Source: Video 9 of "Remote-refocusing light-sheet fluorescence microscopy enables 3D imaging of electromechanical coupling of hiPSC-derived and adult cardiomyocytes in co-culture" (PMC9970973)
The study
The authors place freshly isolated adult rat left-ventricle cardiomyocytes on top of a layer of human iPSC-derived cardiomyocytes (hiPSC-CM) and image them in 3D with a remote-refocusing light-sheet microscope. They ask whether and how the two cell types interact, varying co-culture time and blocking contraction in some samples.

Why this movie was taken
It shows a day 1 (about 24 h) co-culture treated with para-nitroblebbistatin (NBleb, 25 µM), a myosin inhibitor used to uncouple contraction from calcium dynamics. There is no electrical pacing. All cells are loaded with the calcium dye Fluo-4, brighter when calcium rises. Single panel, labelled YX: a maximum intensity projection along z of the Fluo-4 channel. Hue codes height above the coverslip, from 0 µm (cyan) to 30 µm (red), not calcium; brightness carries the Fluo-4 signal. Adult cells are typically elongated and lie above the hiPSC-CM layer. Imaged at 4 volumes per second; printed clock 0.0 to 14.5 s; playback 2× real time. Scale bar 20 µm.

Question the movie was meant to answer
With contraction inhibited and no pacing, what does calcium do over time in the adult cell and in the hiPSC-CM layer, and how do the two compare?

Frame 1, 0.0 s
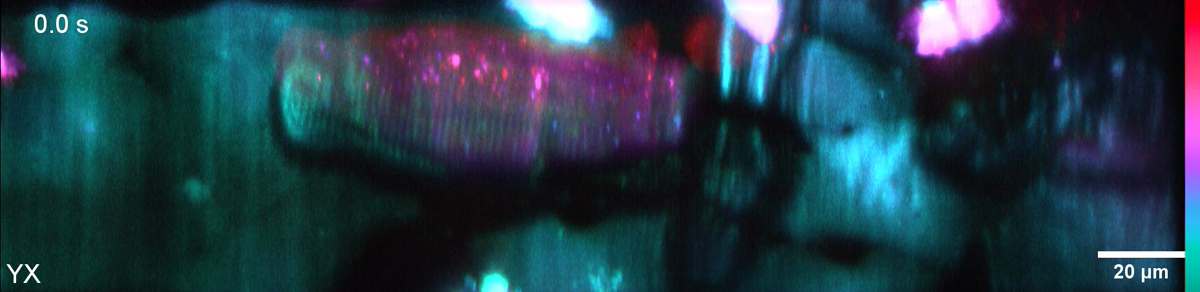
Two kinds of heart muscle cell share this dish. A rod-shaped adult rat ventricular myocyte, roughly 95 µm long, lies on a sheet of flatter, immature human iPSC-derived cardiomyocytes, and the height coding places much of its body above them. Normally an action potential opens L-type calcium channels, the entering calcium triggers ryanodine receptors to release more from the sarcoplasmic reticulum, and myosin turns that rise into shortening before SERCA and the sodium-calcium exchanger clear it. hiPSC-CMs commonly fire spontaneously, whereas healthy adult ventricular cells usually stay quiet unless stimulated. With myosin blocked and no pacing, the experiment asks whether calcium still cycles in each cell type, and whether the adult follows the layer.

At this moment the adult cell keeps its ordered architecture: cross-striations about 2 µm apart, matching sarcomere spacing, run across it without obvious hypercontraction. Its Fluo-4 signal is modest, with no wavefront. The bright puncta in its upper part could be calcium sparks, but are as likely dye trapped in organelles; persistence would favour the latter. The layer glows diffusely, but one frame cannot separate rest from part of a transient. The intensely bright compact bodies nearby are probably calcium-overloaded, damaged cells.

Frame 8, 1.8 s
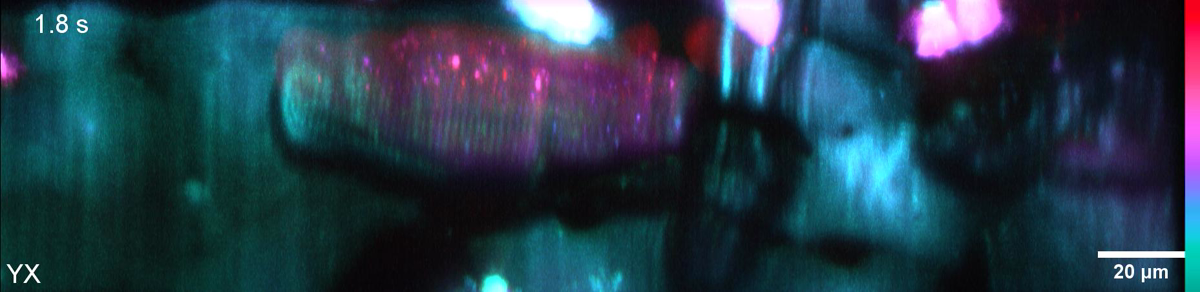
Both cell types are at rest: neither the adult myocyte nor the hiPSC-CM layer fires a calcium transient in these 1.8 s. The adult's Fluo-4 stays level to within about 1%. The layer creeps up by roughly 2–4%, most in the brighter fibrous patch, which is far too gradual for a transient. Whole-cell transients in cardiomyocytes usually last several hundred milliseconds, so four volumes per second should have caught one. The creep could be a slow gain in diastolic calcium or dye still becoming active inside the cells; Fluo-4 intensity alone cannot say. If the layer is spontaneously active, its interval between beats is longer than this window.

The adult's bright puncta hold their places throughout, whereas a calcium spark fades within tens of milliseconds. This favours dye held in organelles such as mitochondria or lysosomes, though brief sparks could still be missed at this rate. The adult's quiet, unwaving calcium and intact striations argue against calcium overload, but coupling remains untested until one of the cell types fires.

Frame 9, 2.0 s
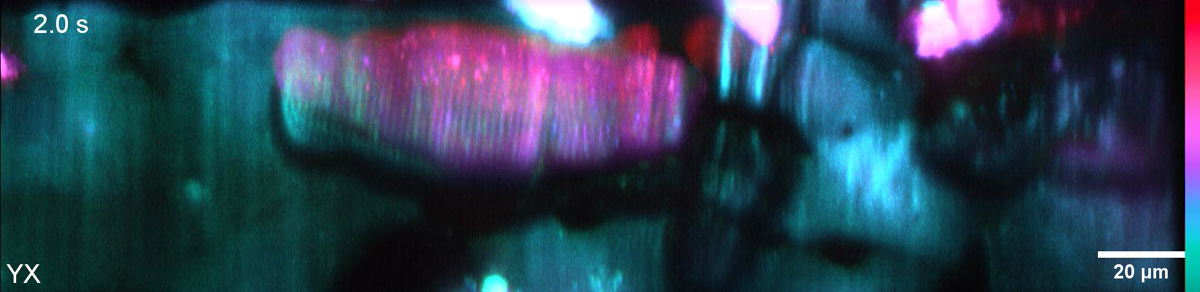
The adult myocyte and the hiPSC-CM layer fire together, with no pacing. The adult's Fluo-4 jumps by nearly 60% from end to end within one volume, about 0.25 s. Calcium waves in adult ventricular cells typically travel near 100 µm/s and would cover only about a quarter of this cell in that time. Near-simultaneous release along its length therefore points to an action potential, with L-type entry triggering ryanodine receptors throughout the T-tubule network. The striations keep their spacing and the ends stay put, as expected with myosin blocked.

The layer's rise is much smaller and easily missed beside the adult: about 10% in a layer cell some 80–100 µm beyond the adult's end, and 4–8% elsewhere. At that distance scattered light from the adult is unlikely to explain it. High-lying material at the far upper edge brightens too, perhaps part of another adult cell. Synchrony favours a shared electrical event, probably passed through new gap junctions, but one volume cannot show which cell fired first.

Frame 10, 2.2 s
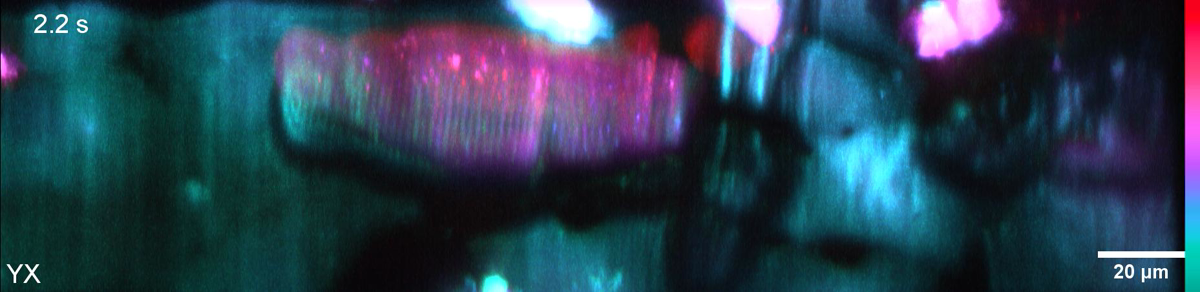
The adult myocyte is already clearing its calcium while the layer holds its rise. The adult's diffuse Fluo-4 falls along the whole length, from nearly 60% above rest to under 40%, about one volume after the jump. Uniform decline, with no trailing wavefront, fits recovery from a synchronous release. In rat ventricle, SERCA is known to return most of this calcium to the sarcoplasmic reticulum, with the sodium-calcium exchanger expelling a smaller share. As the cytosolic haze fades, the puncta stay bright and in place, strengthening the case for trapped dye over sparks. The striations hold their positions, so the cell neither shortened nor relaxed measurably.

The hiPSC-CM beyond the adult's end stays at its peak, still about 10% above rest. Light scattered from the adult would have dimmed along with it, so this is the layer cell's own transient. A later, flatter peak is expected of hiPSC-CMs, whose sparse T-tubules slow both release and removal (PMC5808345). The high-lying edge material has almost faded, faster than the adult.

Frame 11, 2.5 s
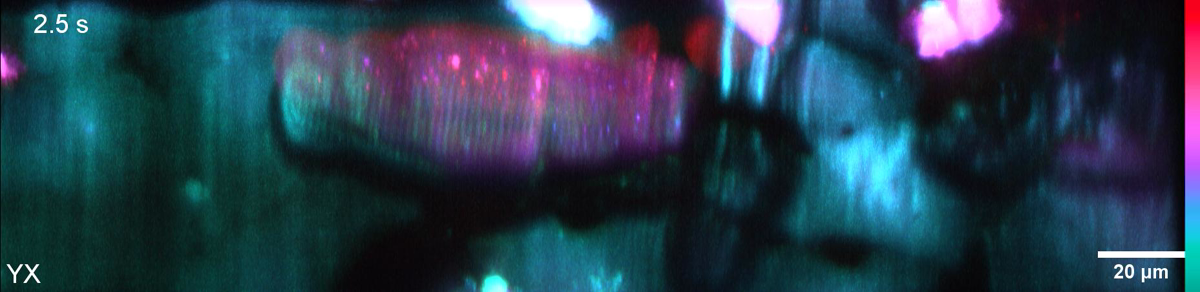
The adult myocyte's recovery is slowing: its diffuse Fluo-4 falls again along the whole length, by a smaller step than before, to about 20% above rest. A fast fall that then slows fits SERCA, which removes less calcium per unit time as cytosolic calcium drops, although Fluo-4's own unbinding may stretch the tail. Over 60% of the rise has gone half a second after its appearance, so the sarcoplasmic reticulum is probably reloading well. No secondary wave or local re-release follows, which again argues against calcium overload. The bright transverse band near mid-cell dims with the haze but stays brighter than its surroundings, suggesting a thicker or more heavily loaded region rather than continuing release.

The hiPSC-CM beyond the adult's end now begins to decline, but has given up only a small part of its rise while the adult has lost most of its own. The layer fired with the adult and is recovering more slowly. Whether that timing repeats will help separate coupling from coincidence.

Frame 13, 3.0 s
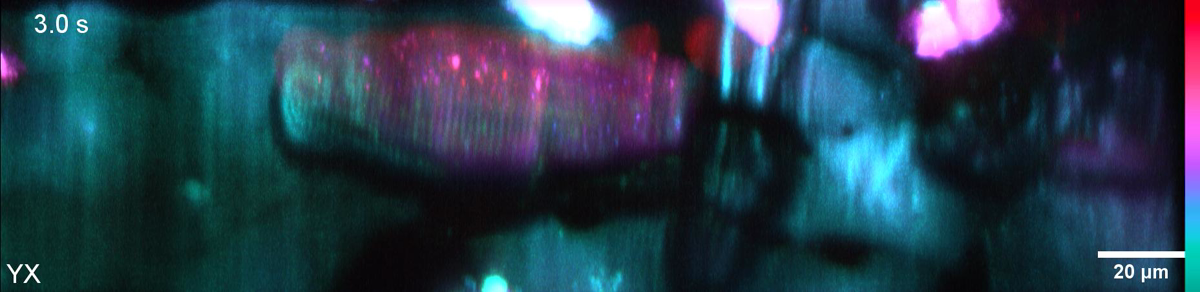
The adult myocyte is nearly back in diastole. Its diffuse Fluo-4 falls from about 20% to under 10% above its resting level over this half second, in shrinking steps. About 85% of the rise has cleared a second after the beat, with a slow tail still to go. The puncta and the core of the mid-cell band have outlasted most of the transient in the same places, as expected for trapped dye.

No second release follows. Calcium-overloaded adult cells often produce after-waves or delayed afterdepolarisations soon after a beat; their absence here suggests the store is refilling without spilling. The hiPSC-CM beyond the adult's end is also declining, but still keeps more than half of its smaller rise, so the immature cell clears calcium more slowly. Elsewhere the layer stays a few per cent above its earlier level, perhaps slow recovery on top of its upward creep. Adult ventricular cells normally rest stably because inward-rectifier potassium current holds their membrane negative, so the trigger was probably brief and may have come from the layer.

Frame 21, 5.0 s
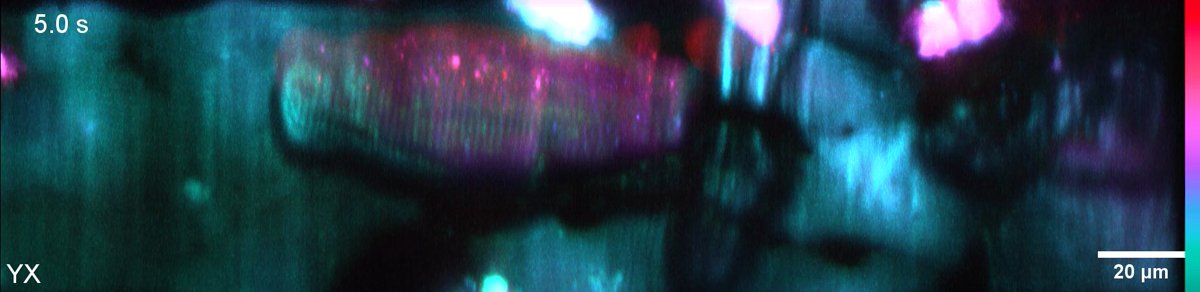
The adult myocyte and the layer rest together for these two seconds. The adult's Fluo-4 completes its slow tail and shows no new jump or wave, while the striations, puncta and mid-cell band keep their places. About three seconds have now passed since it fired, so any rhythmic drive must be slower than roughly 20 beats per minute. The stable rest suggests that the refilled sarcoplasmic reticulum is not spilling calcium, as a strong inward-rectifier current and a store below its release threshold would allow.

The hiPSC-CM layer does not fire again either. The layer cell beyond the adult's end finishes its decline, while the bright neighbouring patch creeps up by about 2%, without the step that marked the beat. That creep is too slow for a transient and may reflect diastolic calcium or changing dye signal. Neither cell type has beaten without the other so far, which fits a shared rhythm, although a single joint beat could still be coincidence.

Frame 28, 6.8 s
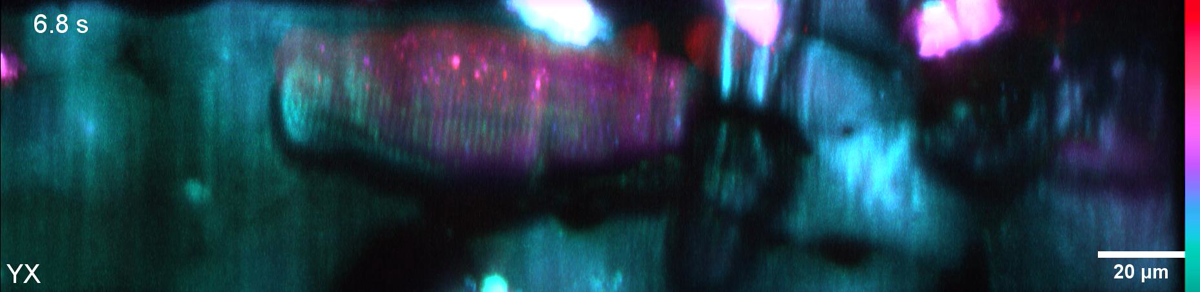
Both cell types stay at rest together. The adult myocyte remains in diastole, with no jump or travelling wave and no shift in its striations; its Fluo-4 rises by only about 1%. About 4.8 s have passed since its only beat, so any regular drive must be slower than about 13 per minute. That leaves an isolated depolarisation possible, though slow pacing is not excluded.

The hiPSC-CM layer climbs slowly instead of firing: about 7% beside the adult, 3–4% in the bright neighbouring patch and less in the cell beyond it. hiPSC-CM transients usually rise within a few hundred milliseconds, so a climb spread over nearly two seconds is not one. It could be slow diastolic calcium gain, as pacemaking cells may show before they fire, or a drift in dye signal; because it differs between cells, it is not a uniform change in brightness. Shared silence is what coupled cells would show between beats, but it cannot by itself prove coupling.

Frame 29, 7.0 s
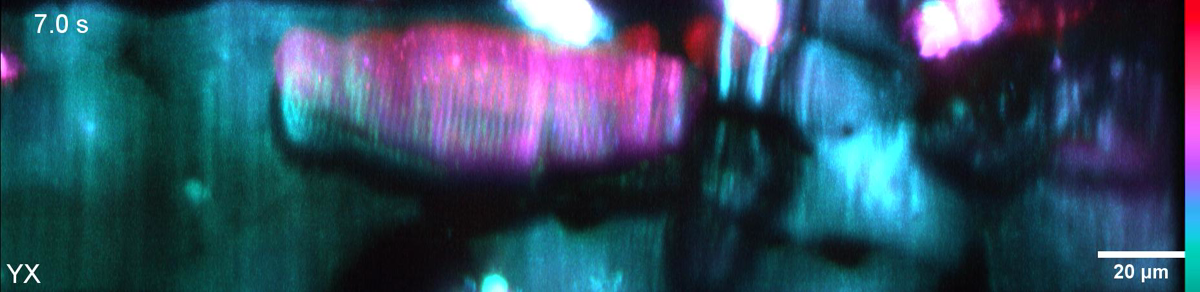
The adult myocyte and the layer fire together a second time. The adult's Fluo-4 brightens along its whole length within one volume, again too fast for a wave crossing the cell, so an action potential probably triggered release throughout. The striations hold their positions, consistent with myosin block leaving calcium release intact. The mid-cell band brightens strongly too, so it contains responsive dye, perhaps in a thicker or more heavily loaded region.

The layer also steps up. This volume is brighter even where there are no cells, so the jump overstates both responses and does not show a larger adult release; single planes of the same recording put the adult's rise near 60%, like the first, and the responding layer cell's near 11%. The high-lying edge material brightens again as well. The joint beat comes 5 s after the first, weakening both coincidence and an isolated depolarisation and allowing a slow shared rhythm near 12 per minute. hiPSC-CMs are known to be spontaneously active, so the layer is a plausible pacemaker, but the order of firing is unresolved.

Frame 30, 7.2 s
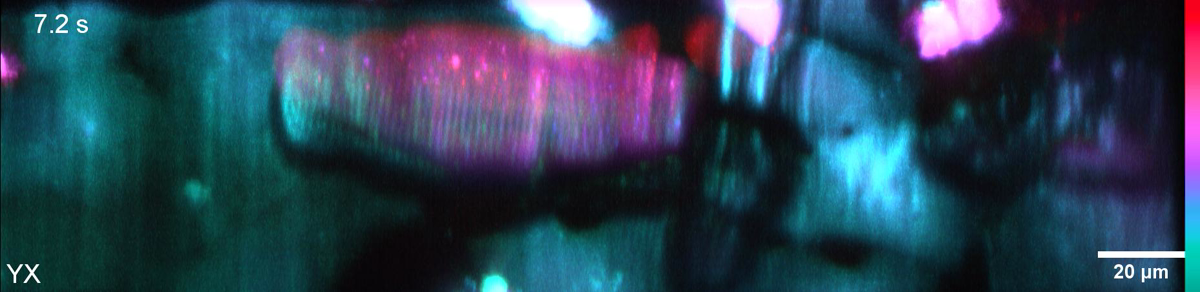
The adult myocyte is already clearing the calcium from its second beat. Its diffuse Fluo-4 signal falls along the whole length to about 36% above rest, with no trailing front, the level it had reached one volume after the first beat. Similar early recovery on both occasions suggests that calcium removal, probably mostly by SERCA, is working consistently, although four volumes per second cannot resolve small differences in rate.

The mid-cell band dims with the cytosol around it but stays brighter than its neighbours. Rising and falling with the beat supports calcium-sensitive dye in a thicker or more heavily loaded strip, rather than a separate release site. The upper puncta stand out again as the haze drops. The sarcomeres keep their positions, so myosin block still holds through this beat.

The hiPSC-CM layer remains above its pre-beat level now that overall brightness is back to normal: by 8–9% in the cell beyond the adult's end and 3–5% elsewhere. That lasting step confirms a real layer transient with this beat. The high-lying edge material has again nearly faded.

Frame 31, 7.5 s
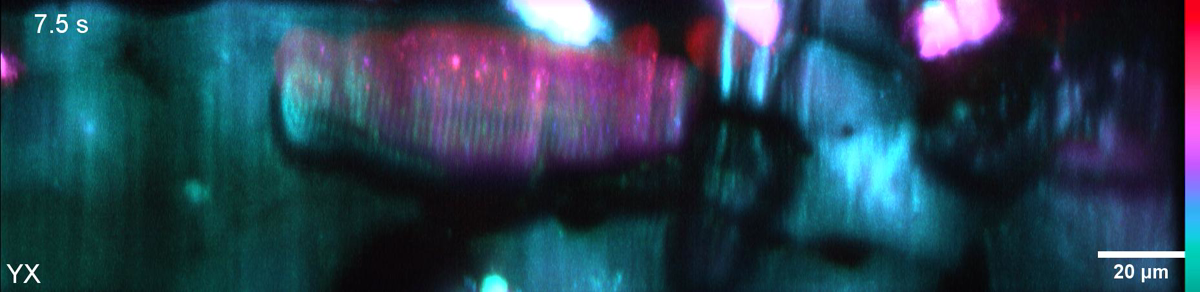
The adult myocyte is in the slower tail of its second recovery. Its diffuse Fluo-4 signal falls again along the whole length, by a smaller step, to about 20% above rest half a second after the beat appeared. The first beat followed the same course, so the calcium removal machinery probably reset fully during the five-second rest. No part of the cell lags or re-releases, and the sarcomeres stay in register.

Within the mid-cell band, a compact bright core persists while the cytosol around it dims. The band therefore probably combines calcium-responsive cytosol with some trapped or compartmentalised dye.

The hiPSC-CM beyond the adult's end has only begun to fall, from 8–9% to 7–8% above its pre-beat level. The adult has lost more than 60% of its rise in the time this layer cell has lost little of its own, as after the first beat. Slower removal fits the weaker T-tubule and store organisation of hiPSC-CMs, and the repeat makes the layer response to this rhythm more secure.

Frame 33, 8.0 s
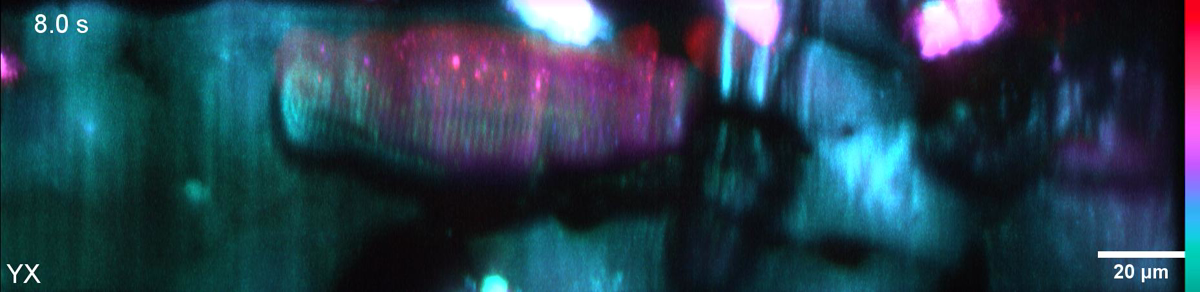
The adult myocyte is close to diastole after its second beat. Its diffuse Fluo-4 signal falls to about 9% above its pre-beat level along the whole length, in shrinking steps, so most of the rise has cleared about a second after release, matching the first cycle. No after-wave suggests an overfilled store. The compact core of the mid-cell band and the upper puncta persist, as expected of trapped dye.

The hiPSC-CM beyond the adult's end is still recovering, at 5–6% above its pre-beat level and with more than half of its rise left. Layer cells nearer the adult stay 2–4% up, with little sign of a clean fall, so part of their step may belong to a slow upward drift. A second cycle has therefore kept the same pattern: a joint start, then faster clearance in the adult. The two beats began about 5 s apart; if a slow rhythm drives both, the next should come near 12 s, whereas an irregular interval would favour sporadic depolarisations.

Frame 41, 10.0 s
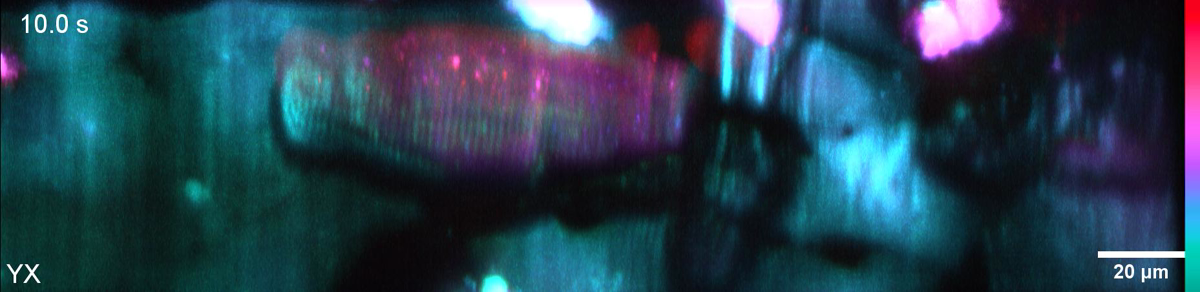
The adult myocyte and the layer rest together for these two seconds. The adult's diffuse Fluo-4 settles a further 4–5%, completing its tail, with no jump, local re-release or travelling wave, and the sarcomeres stay in register. Three seconds after the second beat it is as quiet as it was three seconds after the first, although its baseline sits about 4% above where it was before this beat. The sarcoplasmic reticulum has therefore probably refilled without exceeding its release threshold, while inward-rectifier current keeps the membrane negative. The upper puncta and the core of the mid-cell band hold their places, as trapped dye should.

The hiPSC-CM layer shows no transient either. The cell beyond the adult's end eases down towards rest, while the layer beside the adult and the bright patch edge up by about 1%. Neither cell type has fired outside the two joint beats, which supports a common rhythm but cannot show what sets it. The rest is compatible with a roughly five-second interval, which the period around 12 s will test.

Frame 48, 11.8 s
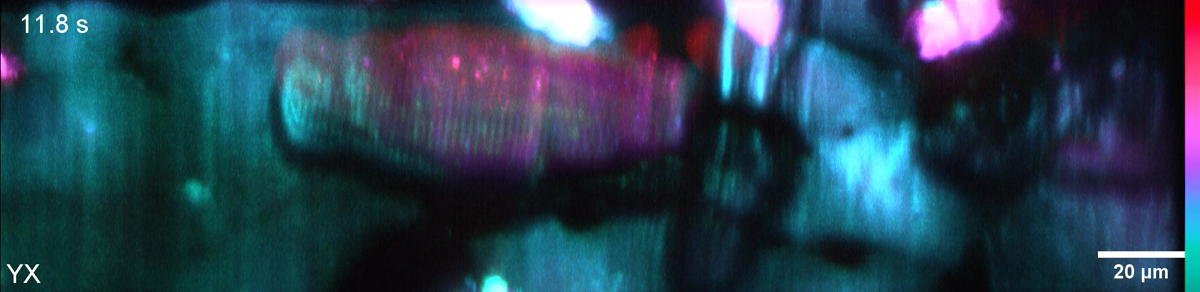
Both cell types stay at rest for these 1.8 seconds. The adult myocyte shows no jump, local release or wave, and its sarcomeres stay in register. It is now about 4.8 s past its second beat, the same point at which it was still silent before that beat, so a rhythm near five seconds remains possible and the next volume or two should test it.

The adult's resting Fluo-4 creeps up by 1–2% here, and its level before a beat has risen by roughly 10% since the start. Spontaneous release driven by store overload is often preceded by rising diastolic calcium, so this weakens any argument from a flat baseline. Yet no waves accompany it, and drift in dye signal would look the same, so a sudden electrical trigger still seems likelier.

The hiPSC-CM layer also creeps upward, by about 3–4% beside the adult and 2–3% in the bright patch, without a step. Its two small transients so far have coincided with the adult's beats, and it has fired none alone.

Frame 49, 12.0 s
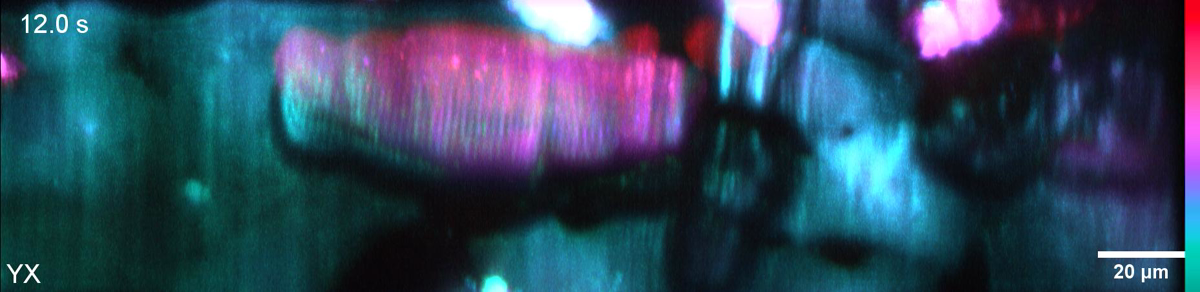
The adult myocyte and the layer fire together a third time, on the schedule the first two beats predicted. The adult's Fluo-4 again brightens by more than 50% along the whole length within one volume, with no wavefront, so an action potential probably triggered release throughout. The mid-cell band brightens with the surrounding cytosol, while the ends and striations hold their positions under myosin block.

Beats now begin near 2, 7 and 12 s, giving two intervals that match within the 0.25 s sampling. That favours a slow, regular drive near 12 per minute over sporadic depolarisations, although three beats are few. The layer steps up in the same volume, by about 8% in the cell beyond the adult's end and 2–6% elsewhere. Three coincident rises make chance unlikely and favour electrical coupling or a common source. The high-lying material at the far upper edge brightens as it did with both earlier beats, so a further cell probably shares the drive. The volume rate is too slow to show whether the layer, the adult or another cell leads.

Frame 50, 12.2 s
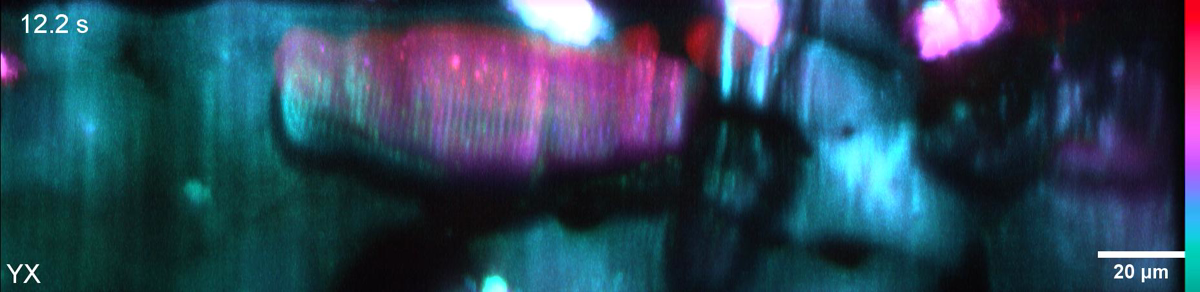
The adult myocyte is clearing its third calcium release. Diffuse Fluo-4 signal falls along the whole length within one volume, from over 50% to about 34% above rest, with no trailing front, as it did after the first two beats. Three similar early recoveries suggest that calcium removal, probably mainly by SERCA, keeps pace with this slow rhythm, without obvious fatigue. The mid-cell band dims with the cytosol but stays brighter than its surroundings, and the sarcomeres hold their positions, so calcium cycles while myosin stays blocked.

The hiPSC-CM beyond the adult's end is still rising slightly, to 9–10% above rest, as the adult falls. Its later peak fits slower release in immature cells and does not by itself mean that the adult leads, since both rises began within one volume. The high-lying edge material has lost most of its rise, as after each earlier beat. It fades faster than the adult, so whether it is a second adult cell remains uncertain, but its timing ties it to the same rhythm.

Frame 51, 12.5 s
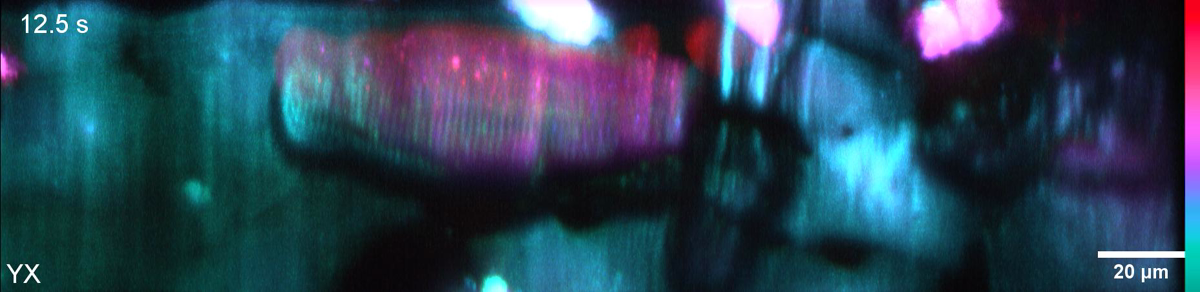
The adult myocyte is in the slower tail of its third recovery. Diffuse Fluo-4 signal falls again along the whole length to about 19% above rest, so well over half of the rise has gone half a second after the beat appeared. All three beats have now followed this course, so the sarcoplasmic reticulum probably releases and recaptures a similar load each time, as expected when a roughly five-second rest lets the store refill and ryanodine receptors recover fully. The mid-cell band keeps its compact core as the cytosol beside it dims, and the sarcomeres stay in register. No region lags or re-releases, so nothing suggests that repeated beating is provoking waves.

The hiPSC-CM beyond the adult's end has turned down from its peak but still sits 7–8% above rest, keeping most of its smaller rise. The layer nearer the adult and the bright patch also stay 2–4% up. For a third time the layer outlasts the adult, so the two share the start of the beat but not the speed of calcium removal.

